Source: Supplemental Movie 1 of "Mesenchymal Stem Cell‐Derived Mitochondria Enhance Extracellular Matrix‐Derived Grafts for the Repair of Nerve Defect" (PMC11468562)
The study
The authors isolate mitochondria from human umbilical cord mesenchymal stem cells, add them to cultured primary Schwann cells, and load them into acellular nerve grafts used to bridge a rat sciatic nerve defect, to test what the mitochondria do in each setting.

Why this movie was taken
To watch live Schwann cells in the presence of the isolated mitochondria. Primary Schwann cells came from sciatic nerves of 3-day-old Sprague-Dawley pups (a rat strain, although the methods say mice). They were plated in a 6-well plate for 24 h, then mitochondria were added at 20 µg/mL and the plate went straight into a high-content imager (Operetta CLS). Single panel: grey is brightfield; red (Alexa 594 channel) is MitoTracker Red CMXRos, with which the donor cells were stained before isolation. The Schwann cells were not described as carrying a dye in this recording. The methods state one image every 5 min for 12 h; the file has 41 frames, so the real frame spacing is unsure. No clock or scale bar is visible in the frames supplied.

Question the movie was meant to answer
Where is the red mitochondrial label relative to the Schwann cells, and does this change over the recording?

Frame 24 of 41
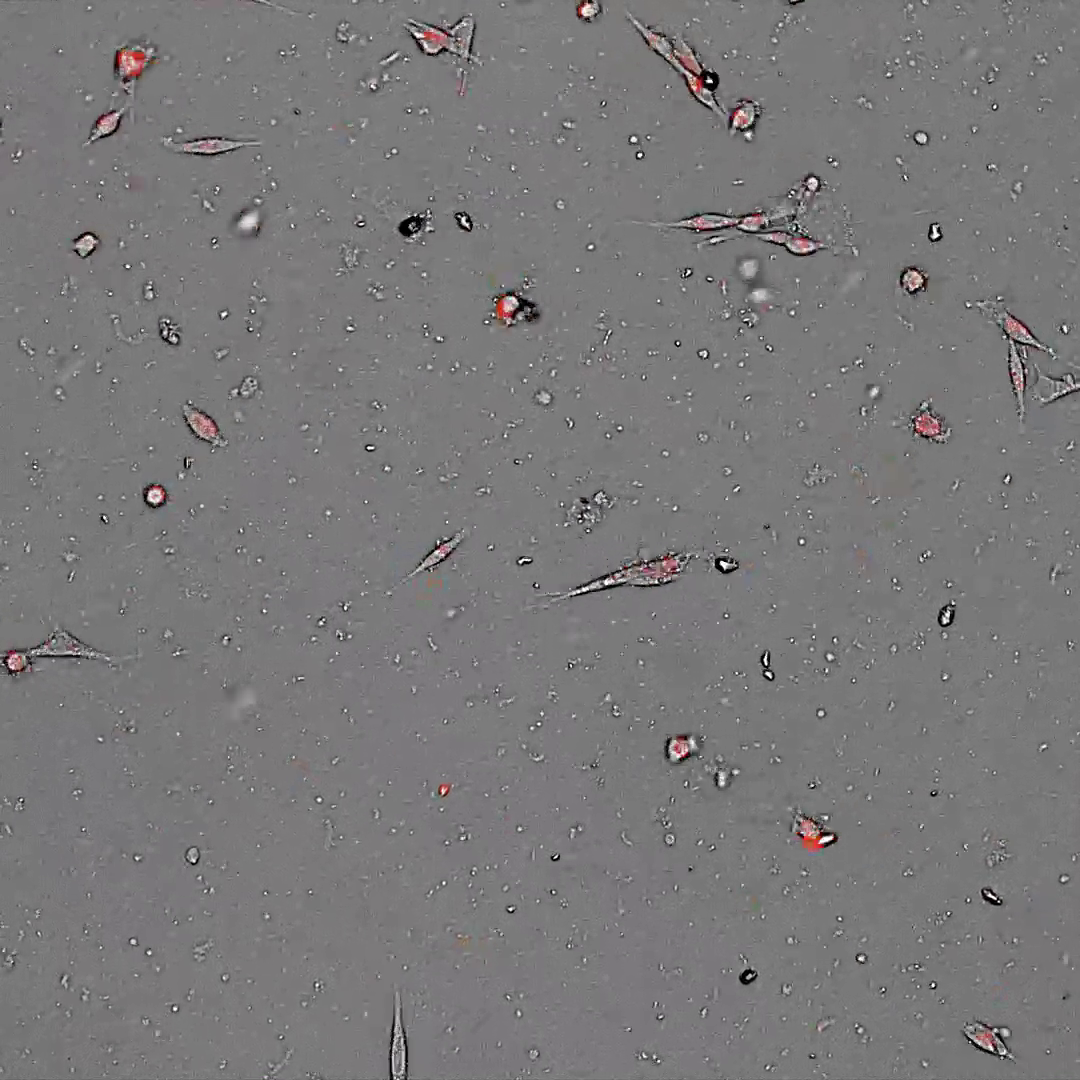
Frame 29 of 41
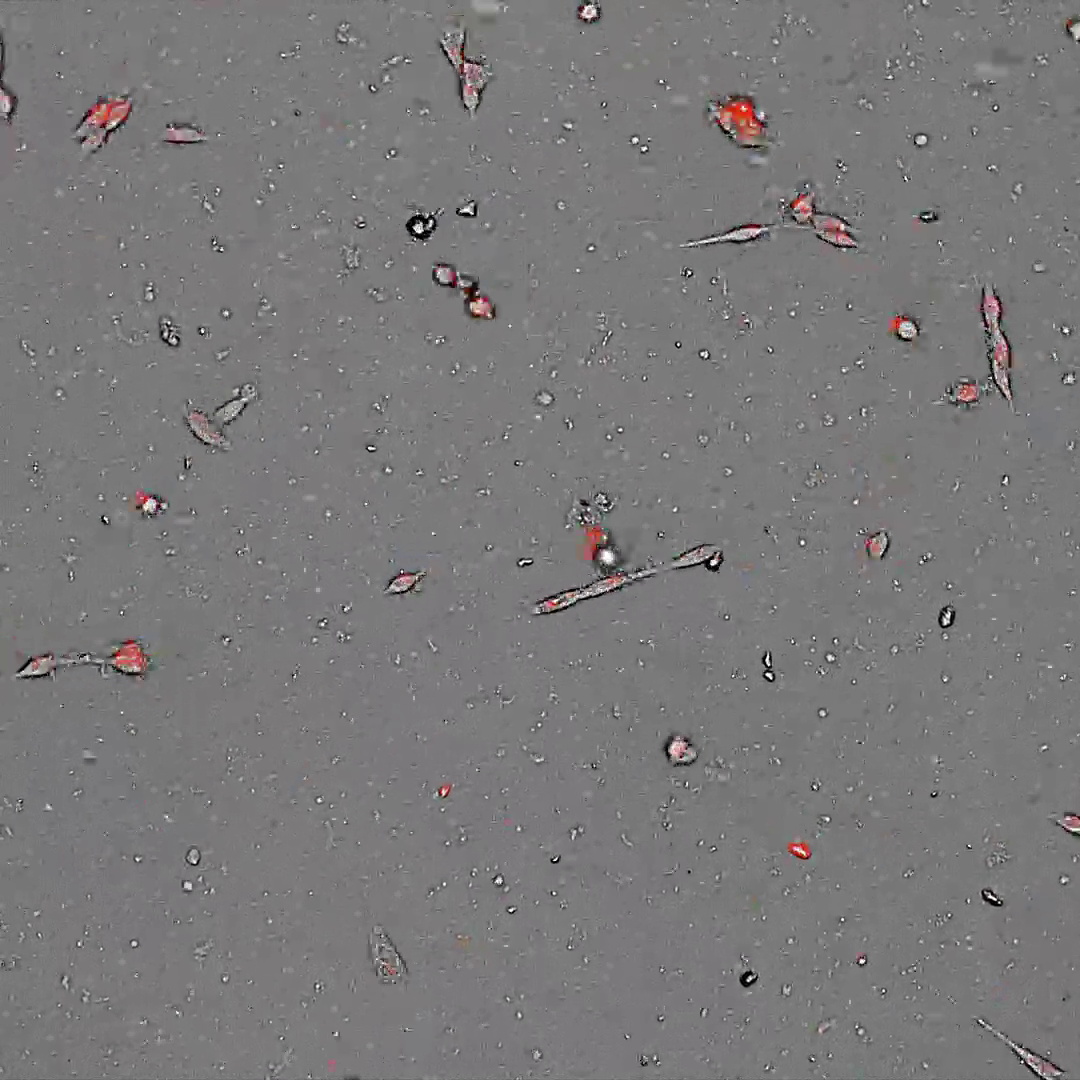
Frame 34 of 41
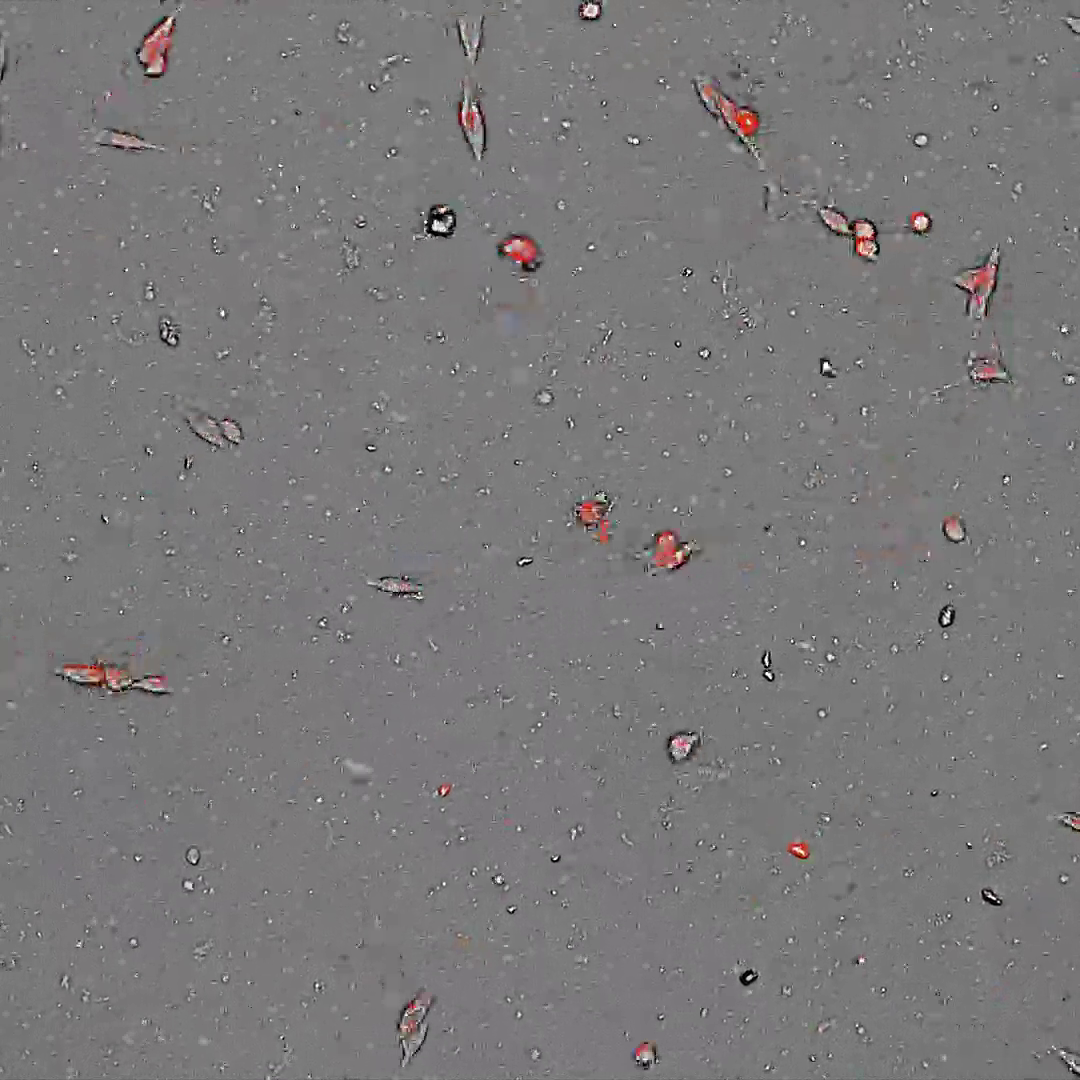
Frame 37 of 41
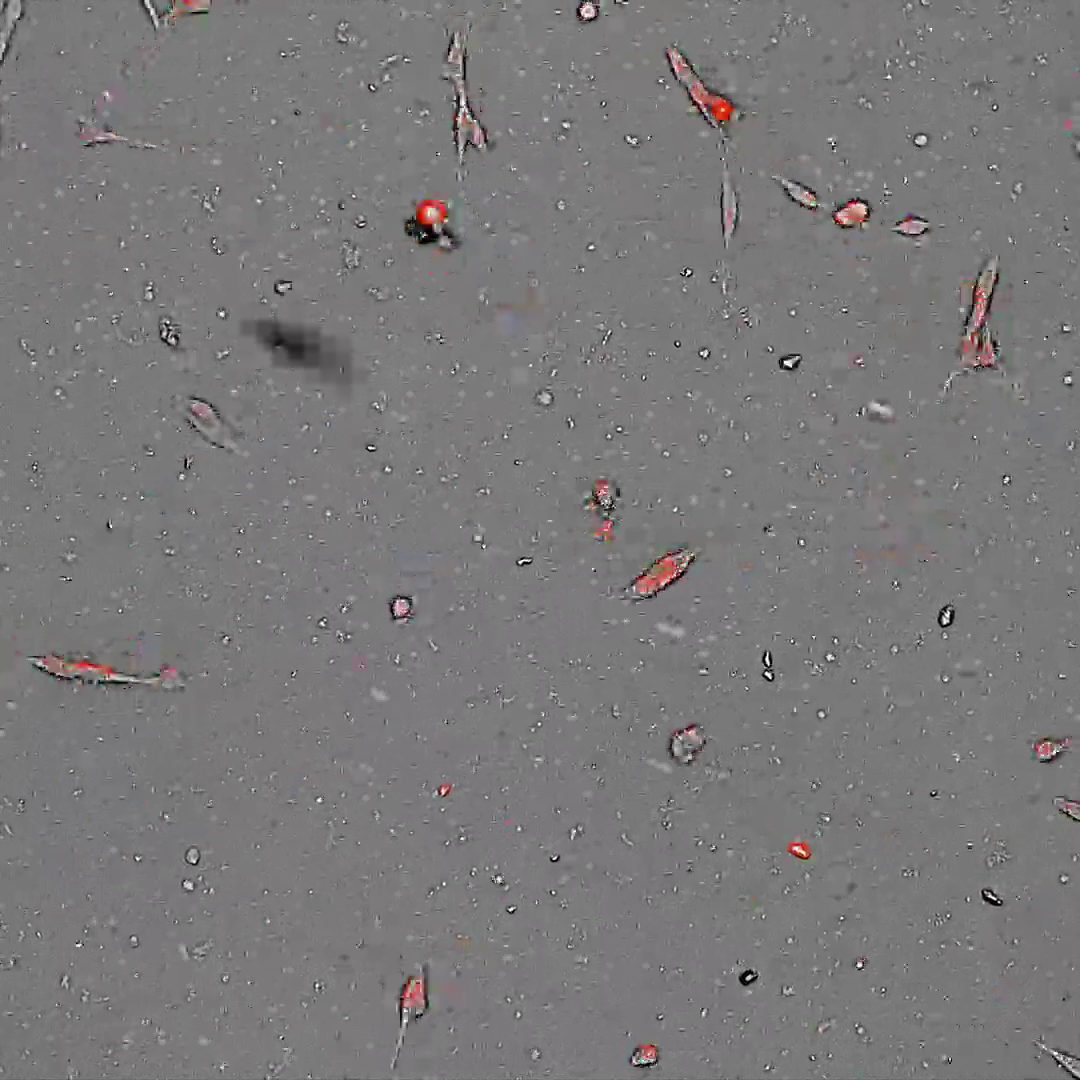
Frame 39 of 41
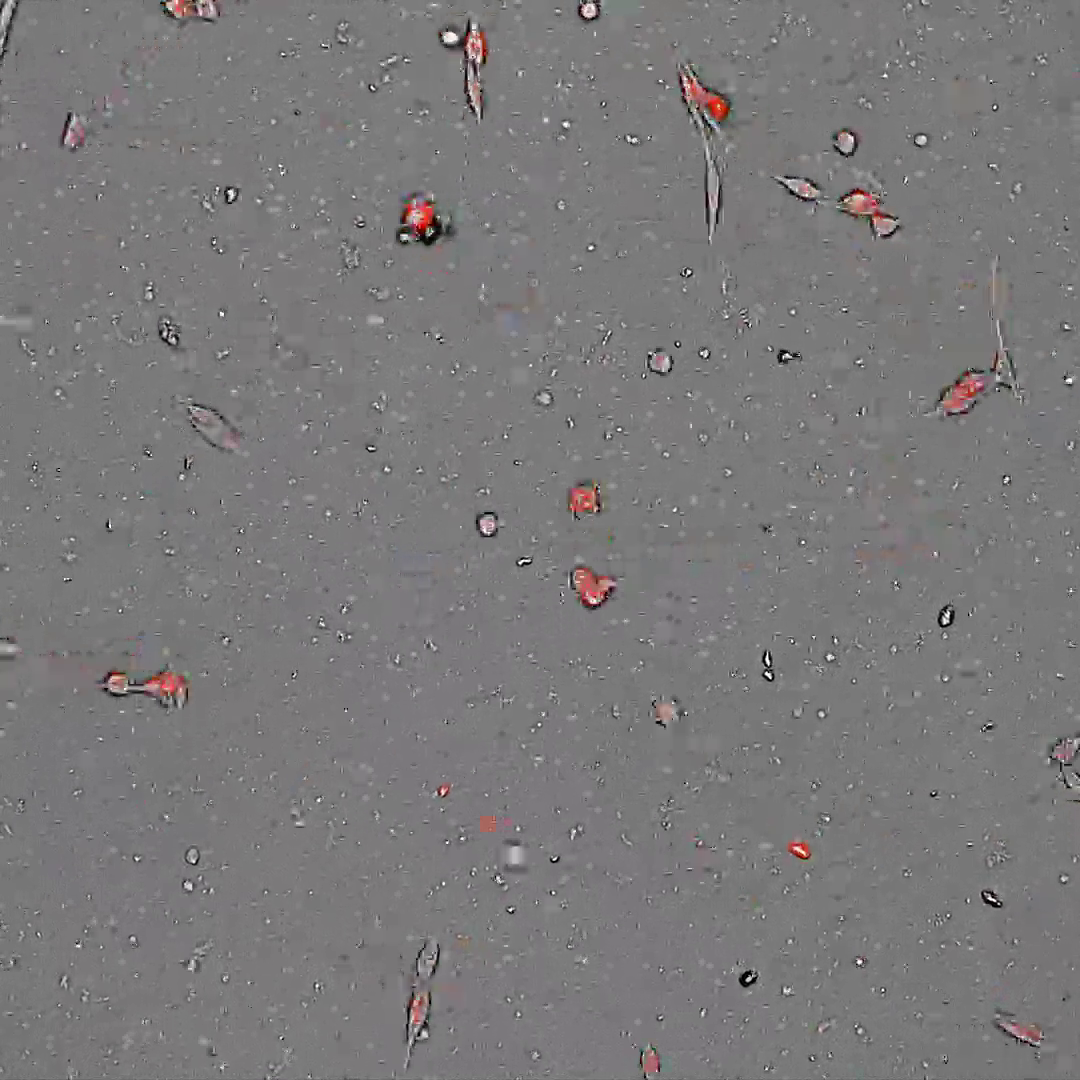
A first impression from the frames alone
The central chain reaches a long-static dark particle, appears to draw it in, and the particle disappears as the MitoTracker signal surges. Seen: a dark refractile particle stays in place near the chain from frame 1 to about frame 26. The chain tip reaches it in frames 27-29. In frames 30-33 a similar dark body sits on or against the chain or collapsed group, and from about frame 35 no dark particle is visible there or at its old site. The same interval contains the collapse and roughly threefold label gain in Note 9, which did not mention the particle. Established: Schwann cells can phagocytose myelin and cell debris. Inference: the chain may have captured and engulfed or carried off debris, and the capture may have triggered the contraction. The particle showed no obvious label, so it need not have supplied the dye. The coincidence makes this the best place in the movie to look for an active uptake event.

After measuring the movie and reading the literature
Schwann cells drag, then lose, unlabelled debris
In one event, a dark particle that sat still for 26 frames was pulled onto a pair of Schwann cells, carried for about four frames and then vanished; a similar free particle appeared elsewhere in that same frame, so being eaten is not shown and release is at least as likely.

What cannot be tested comes first: this movie has one focal plane, no membrane dye and no sister movie, so it cannot show whether a particle entered a cell. Internalisation is demonstrated in none of the three pick-ups that I found.

Schwann cells creep over the dish, form chains and pull back, and cultured ones are known to eat debris. The first reader proposed that the central pair captured a dark particle, made it disappear and brightened as a result. Capture holds for this one event. The rest is unproven or contradicted.

The particle stays within a few pixels of one place for 26 frames. As the cell front arrives it shifts about 8 px, lies against the tip at frame 29, and is about 40 px back along the upper edge at frame 30. It rides the margin of the collapsing pair until frame 33. The background is still. Adhesion and carriage fit best, though three other bodies moved without clear contact by a spread cell. Four untouched bodies stayed in place throughout.

By frame 34 it is gone. In that frame a similar unlabelled body appears at (825,368), in a patch previously blank. Such appearances are rare, two others in 29 frames, so release is credible. But a second static particle vanished from the upper right at frame 33, nearer to the new body, and its size fits slightly better. The images cannot decide between release and engulfment.

The red signal rises 2.7-fold from frame 30 to 31, as the pair collapses. The particle is then still distinct at the margin and carries no red; across its loss the red falls. It therefore neither supplied the dye nor raised it by disappearing. Could contact have triggered the collapse? Contact came first here, but a comparable gain followed pick-up in only one of three cases, and control Schwann cells collapse spontaneously. Compaction of existing label or dye passing between touching cells is more likely, but my shape analysis did not prove compaction. The cause is untested.

The paper does not report this. Text, Scheme 1, Figs 1 and 2 and the supplement's movie and uptake pages concern mitochondria and their effects. The nearest opened paper shows Schwann cells internalising necrotic bodies with confocal proof. What remains new is one record of carriage along the cell margin, with an unknown end. A z-stack with a membrane dye and a pH-sensitive label on debris would settle it.

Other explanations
1) Phagocytosis, about 0.3; internalisation shown in 0 of 3 pick-ups. For: all 3 particles end up indistinguishable beside or on cells. The early one is picked up at f2, rides to f11 and is not distinct at f12; the one at (73,272) joins a round cell at f22-23 and is gone by f25. Cultured Schwann cells are phagocytes. Against: never seen surrounded by cytoplasm; free body appears in the loss frame.
2) Hidden over or under the rounded pair without uptake, about 0.15. A pale patch at (692,548) in f34-36 lacks a dark rim and lies in compression artefact.
3) Capture triggers contraction and dye gain, about 0.05. For: contact (f27-29) precedes collapse (f31) in 1 event. Against: the gain follows pick-up in 1 of 3. After the early pick-up red stays 0-185 in f2-5; at (73,272) it is only 0 to 1,128 as a red cell enters the window. At particle loss red rises in 1 of 3: early 5,066 to 14,017, when two cells join; central and (73,272) fall. One-frame gains of 2.5x or more occur in 14 of 660 linked pairs (2.1%), some being linking errors. Control Schwann cells collapse spontaneously (12.5% of 16).
4) Drift or chance flow rather than pulling, about 0.1. Stage drift is excluded, but the upper-right body drifts about 50 px largely free of cells.
5) Compression artefact causing the loss, <0.05: other dark bodies persist through f34.

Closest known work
Nearest: PMC7642263 (opened). Schwann cells contacted labelled necrotic bodies at about 30 min and internalised them, with confocal 3D proof. Same: cultured Schwann cells contacting debris. Differs: here one unlabelled particle, no proof of entry, possible release. Left as new: only a single-event record of carriage along the cell margin followed by loss.
PMC3522601 (opened): single-cell time-lapse of Schwann cells, with spontaneous retraction and collapse. Same: shape change. Differs: no particle in the passages read.
PMC10917768 (opened): MitoTracker Red signal passes between cells by contact without genuine mitochondrial transfer; other cell types.
PMC13030966 (abstract only): MitoTracker passes from astrocytes to neurons independently of mitochondria.
PMC4190914 and PMC4868981 (abstracts only): uptake of isolated mitochondria; cargo far smaller.

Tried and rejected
Drift: registration 0 px in f30-35. Dye from the particle: none before overlap. Deciding the new body's origin by size: ambiguous. Whole-field accounting of dark bodies in f30-37: the upper-right body is last detected in f32; a low-red dark outline at (794,203) in f33 may be a cell edge, so accounting cannot fix the source. Rounding alone as cause of the label jump: not proven; mean red falls with elongation early (rho -0.53, f1-10), not late (rho -0.02, f31-41), and one-frame red change does not track aspect change (rho -0.04). Pick-up as general cause of label gain: 1 of 3. Erythrocyte identity: no scale or marker. Searches for erythrocyte engulfment or particle pulling by Schwann cells returned no direct match.

